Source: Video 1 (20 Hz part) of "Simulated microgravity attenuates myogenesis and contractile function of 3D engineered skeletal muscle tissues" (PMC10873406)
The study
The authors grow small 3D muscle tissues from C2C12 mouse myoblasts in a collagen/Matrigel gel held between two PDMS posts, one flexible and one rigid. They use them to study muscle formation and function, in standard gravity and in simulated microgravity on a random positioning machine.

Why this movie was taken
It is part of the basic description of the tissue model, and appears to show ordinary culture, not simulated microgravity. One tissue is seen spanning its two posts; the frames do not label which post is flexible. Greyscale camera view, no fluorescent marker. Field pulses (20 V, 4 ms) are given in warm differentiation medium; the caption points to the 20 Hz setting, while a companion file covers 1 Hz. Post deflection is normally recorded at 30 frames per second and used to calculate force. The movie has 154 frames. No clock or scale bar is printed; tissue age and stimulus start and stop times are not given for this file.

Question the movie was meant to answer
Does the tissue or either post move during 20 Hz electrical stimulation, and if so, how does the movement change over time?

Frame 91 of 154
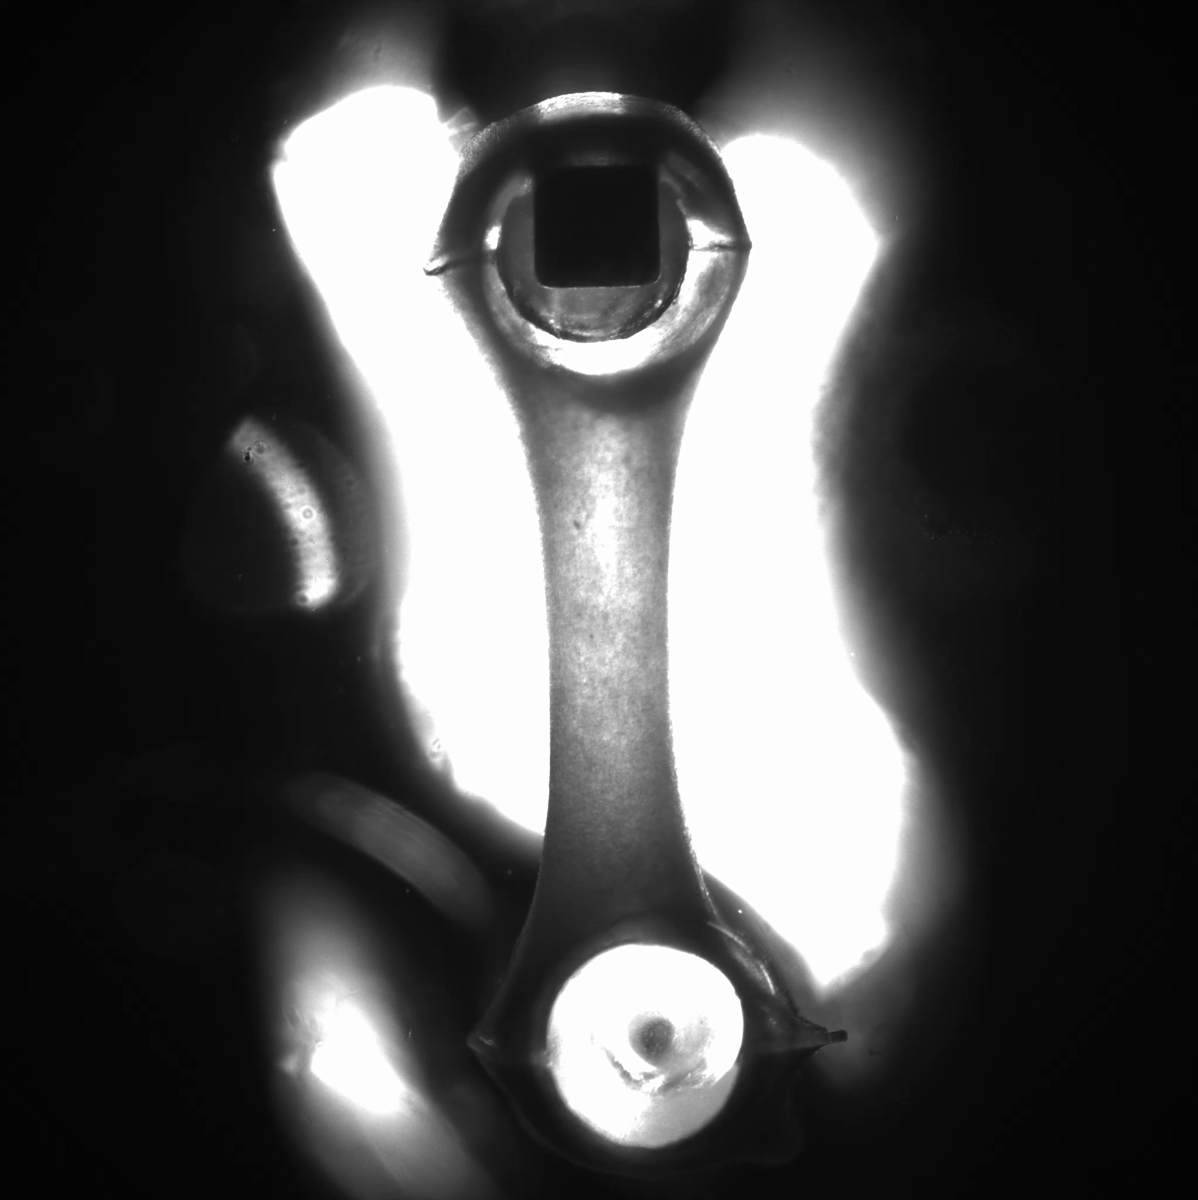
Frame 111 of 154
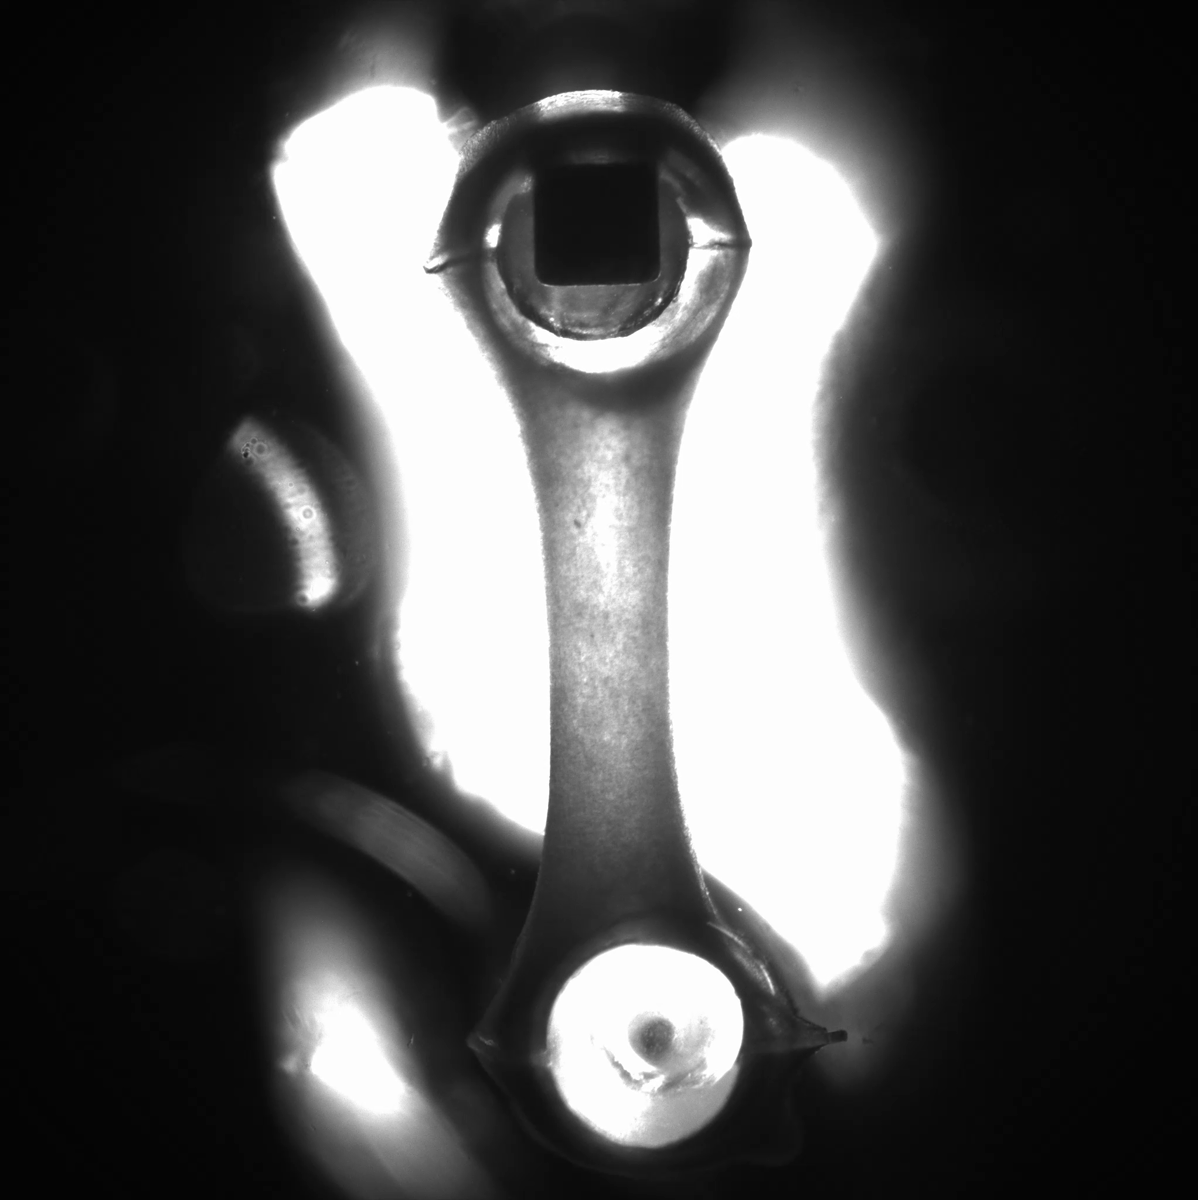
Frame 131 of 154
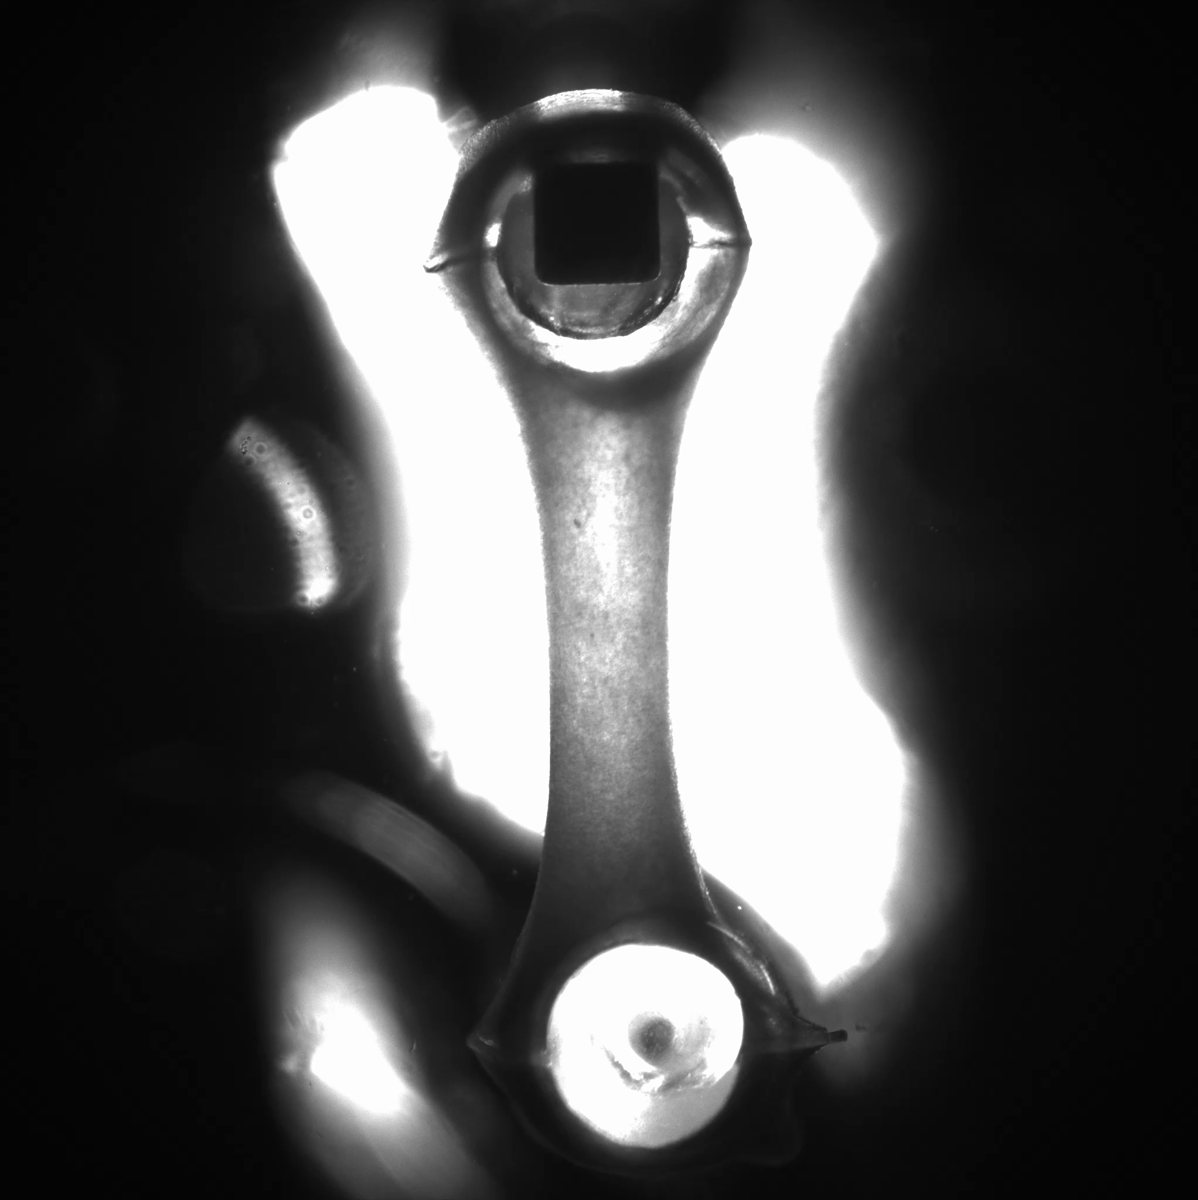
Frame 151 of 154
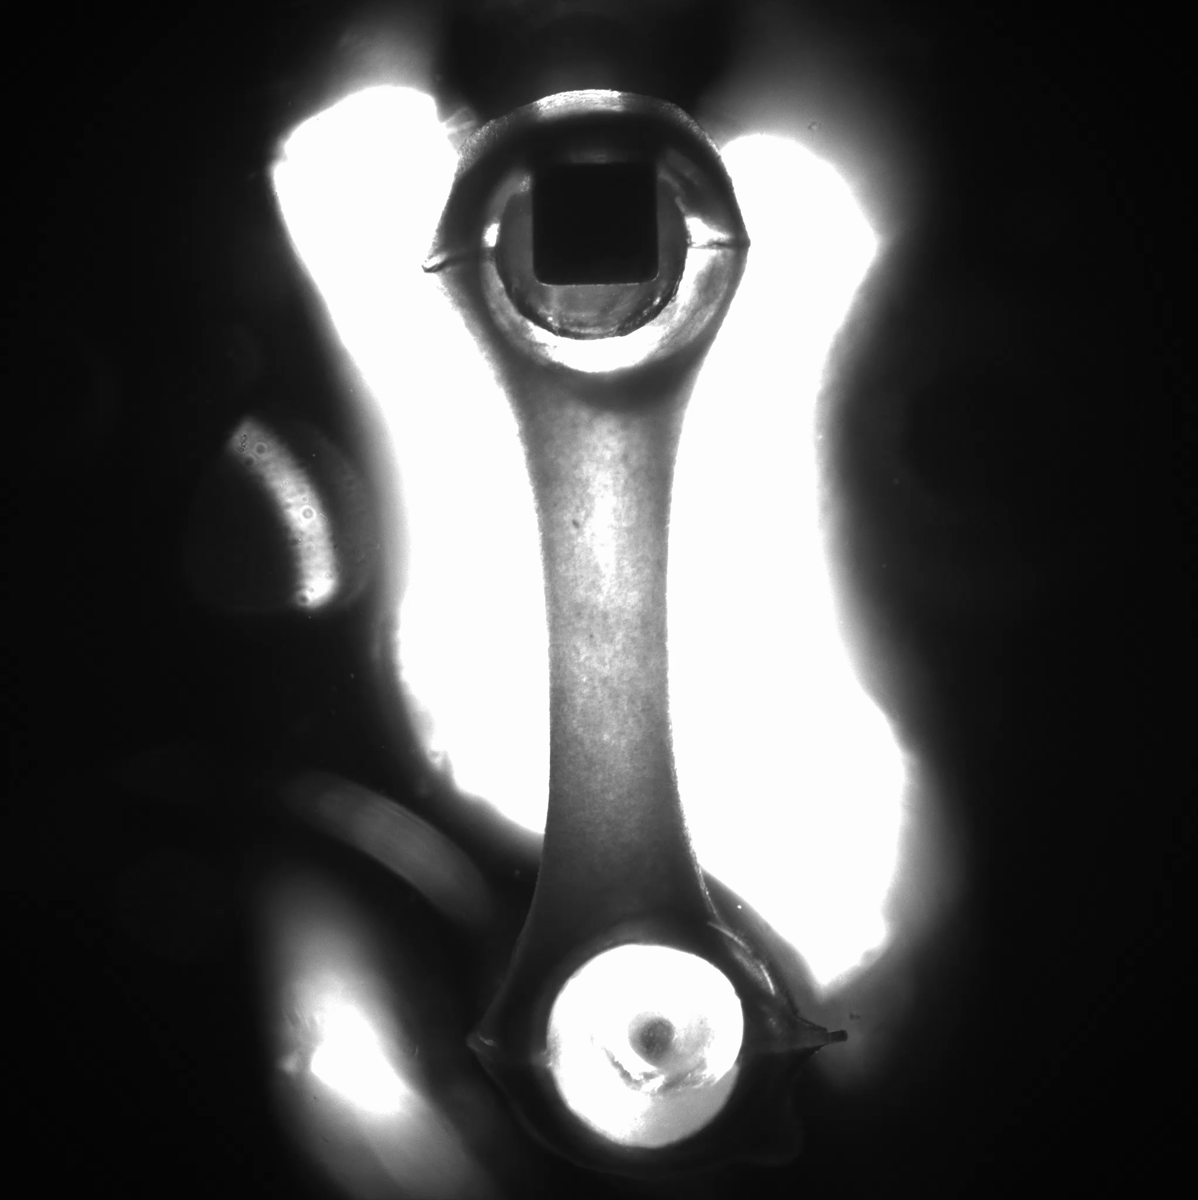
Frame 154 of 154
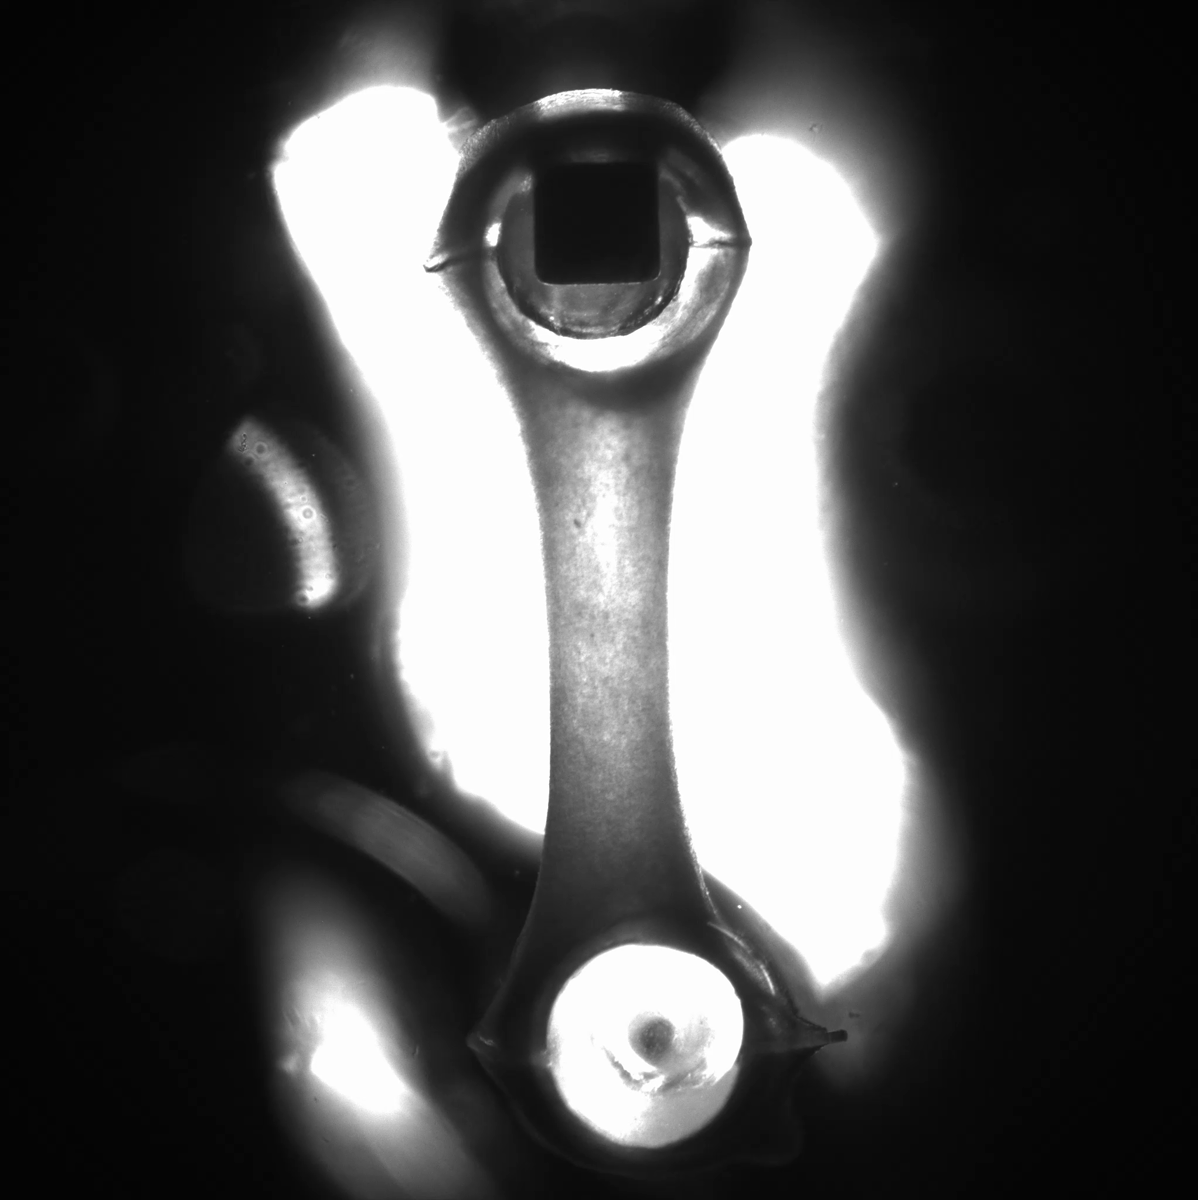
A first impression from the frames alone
A stereotyped small twitch repeats after the tetanus and its rhythm speeds up. Seen (earlier frame-by-frame notes): eight twitches peak near frames 86, 97, 107, 116, 125, 134, 142 and 151, each with nearly the same size and shape. The intervals are about 11, 10, 9, 9, 9, 8 and 9 frames. The first twitch comes about 13-14 frames after release begins at frames 72-73, so the gaps shorten from the end of the train and then settle, from roughly 2.7 to 3.5 per second if the file is 30 frames per second. Established: tissues that fire on their own can be slowed by a fast train and then recover (overdrive suppression), partly through Na/K-pump hyperpolarisation, and the pump also hyperpolarises skeletal fibres after tetani. Inference: one unit, a few coupled or single myotubes, may be firing all-or-none from its own pacemaker, reset and slowed by the train and then recovering. Only seven intervals exist and each is good to about one frame, so the trend is suggestive.

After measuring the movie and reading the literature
Small self-twitches follow a muscle tetanus, speeding up
After one burst of fast electrical pulses, a lab-grown muscle strip made eight weak, mostly sideways twitches whose gaps shortened from about 11 to 8-9 video frames, and four similar sideways twitches occur in the 1 Hz companion movie of what looks like the same strip.

The decisive tests cannot be run here: there is no stimulus log, clock, drug or voltage record, and only one train in one tissue. What follows separates what is seen from what is not.

When the 20 Hz train ends, the strap relaxes, but not smoothly. All eight twitches listed by the first reader are there, at frames 86 to 151. Each moves the flexible post 1.2-1.9 px sideways, far above the frame-to-frame noise of about 0.04 px. The gaps are 10.7, 10.1, 8.9, 9.1, 8.2, 8.7 and 8.3 frames. They shorten overall (p = 0.004 on both axes), but the trend is carried by the start: without the first two gaps p is 0.13 and 0.18. So the rhythm speeds up briefly and then is roughly steady.

These twitches pull the post mainly sideways, whereas electrical pulses pull it along the strap by about 30 px. An asymmetric group of myotubes is the natural inference. Four similar twitches occur in the 1 Hz companion movie, one before the first pulse. The strap maps of the three measured agree with the main movie (0.87-0.94), though this alone is not specific, since evoked movements also correlate at 0.64-0.76. Residual pulses and vibration are unlikely.

The proposed cause, overdrive suppression, needs a faster rhythm before the train. None is seen. A detector that recovers all 13 artificial events placed at frames 1-13 finds none there, although an 8-9-frame rhythm would have produced one. The companion's uninterrupted gaps are longer, about 15-17 frames. This tilts towards a train that starts or speeds up the source. But a slow earlier rhythm could be silent by chance for half a second, the source may burst without any train, and the companion's order and time base are uncertain: its twitches are wider, and its evoked twitches narrow from 9.8 to 6.9 frames. Excitation by the train (about 40%) and unrelated bursting (about 35%) are therefore close; suppression is about 15%.

The source paper notes spontaneous contraction in some tissues without analysing it. Its traces, enlarged, show no clear repeated twitches and stop about 0.7 s after the train. Nerve-free myotubes are already known to fire by themselves (PMC5095645). What is left as new is one example of such firing speeding up after a train in a 3D C2C12 tissue. A practical caution remains: small spontaneous twitches can ride on measured relaxation, and axial tracking sees only part of them.

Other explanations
1. Overdrive suppression (15%). For: early gaps longest (10.7, 10.1 against 8.2-9.1). Against: no earlier fast rhythm in 13 testable frames; first onset comes about 13 frames after release, not later than the roughly 15 frames after one single pulse in the companion.
2. Unrelated bursting or drift (35%). For: n = 1 train; the source also fires in the companion before any pulse. Against: ordered shortening straight after the train.
3. Residual or mis-set pulses (3%). Against: pulses drive about 30 px of axial movement, these are 1-2 px sideways at drifting gaps. No stimulus log to exclude it fully.
4. Vibration, camera or fluid (2%). Against: background still.
5. Uneven or dropped frames (5%). Against: no shrinkage of event width (rho 0.29, p 0.49) or decay (rho 0.04, p 0.94), a check. For: companion events are wider (4.7-5.1 frames; main 2.5-3.9, one fit failed at 8.5), and evoked widths there fall from 9.8 to 7.4 to 6.9 frames, so frame timing across or within files may differ. Decay constants agree (about 2 frames).
6. Passive ringing of the post (under 1%). Against: amplitude does not decay; off-axis; present before a pulse.

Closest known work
Nearest: PMC5095645 (opened by passages): nerve-free rat myotubes fire spontaneous action potentials and bursts, partly synchronised across electrodes. Same: myotubes self-fire without nerves. Differs: 2D primary rat cells, no train and recovery rhythm in the passages read. Left as new: one example, in a 3D C2C12 tissue, of a repeating off-axis twitch whose gaps shorten after a 20 Hz train.
PMC10873406 (source, opened): spontaneous contraction mentioned only.
PMC4332283 (opened by passages): guinea pig heart after rapid pacing shows suppressed or excited recovery beats. Same idea, other tissue.
PMC11461784 (opened by passages): little or no force after 60 Hz trains in normal mouse muscle, clear after-contraction with chloride channels blocked. Differs: adult muscle, no regular discrete twitches described.
PMC10640616 (opened by passages): calls C2C12 spontaneous activity negligible; a contrast.
PMC9421439 (opened by passages): C2C12 3D tissue; nothing relevant found.

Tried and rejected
Exact repeated frames: none. Camera motion: not supported. Events before or during the train: none found, with a detector that recovers injected events. Source side in the strap: could not be fixed. Filming order from debris: companion resembles the end of the main file more than its start, suggestive only. Event width as a clock: no within-file shrinkage, but file-to-file mismatch. The strap map as proof of identity: weakened, because evoked fields correlate too. Trend without the first two gaps: not significant. Searches for after-train rhythm in myotubes found no match.

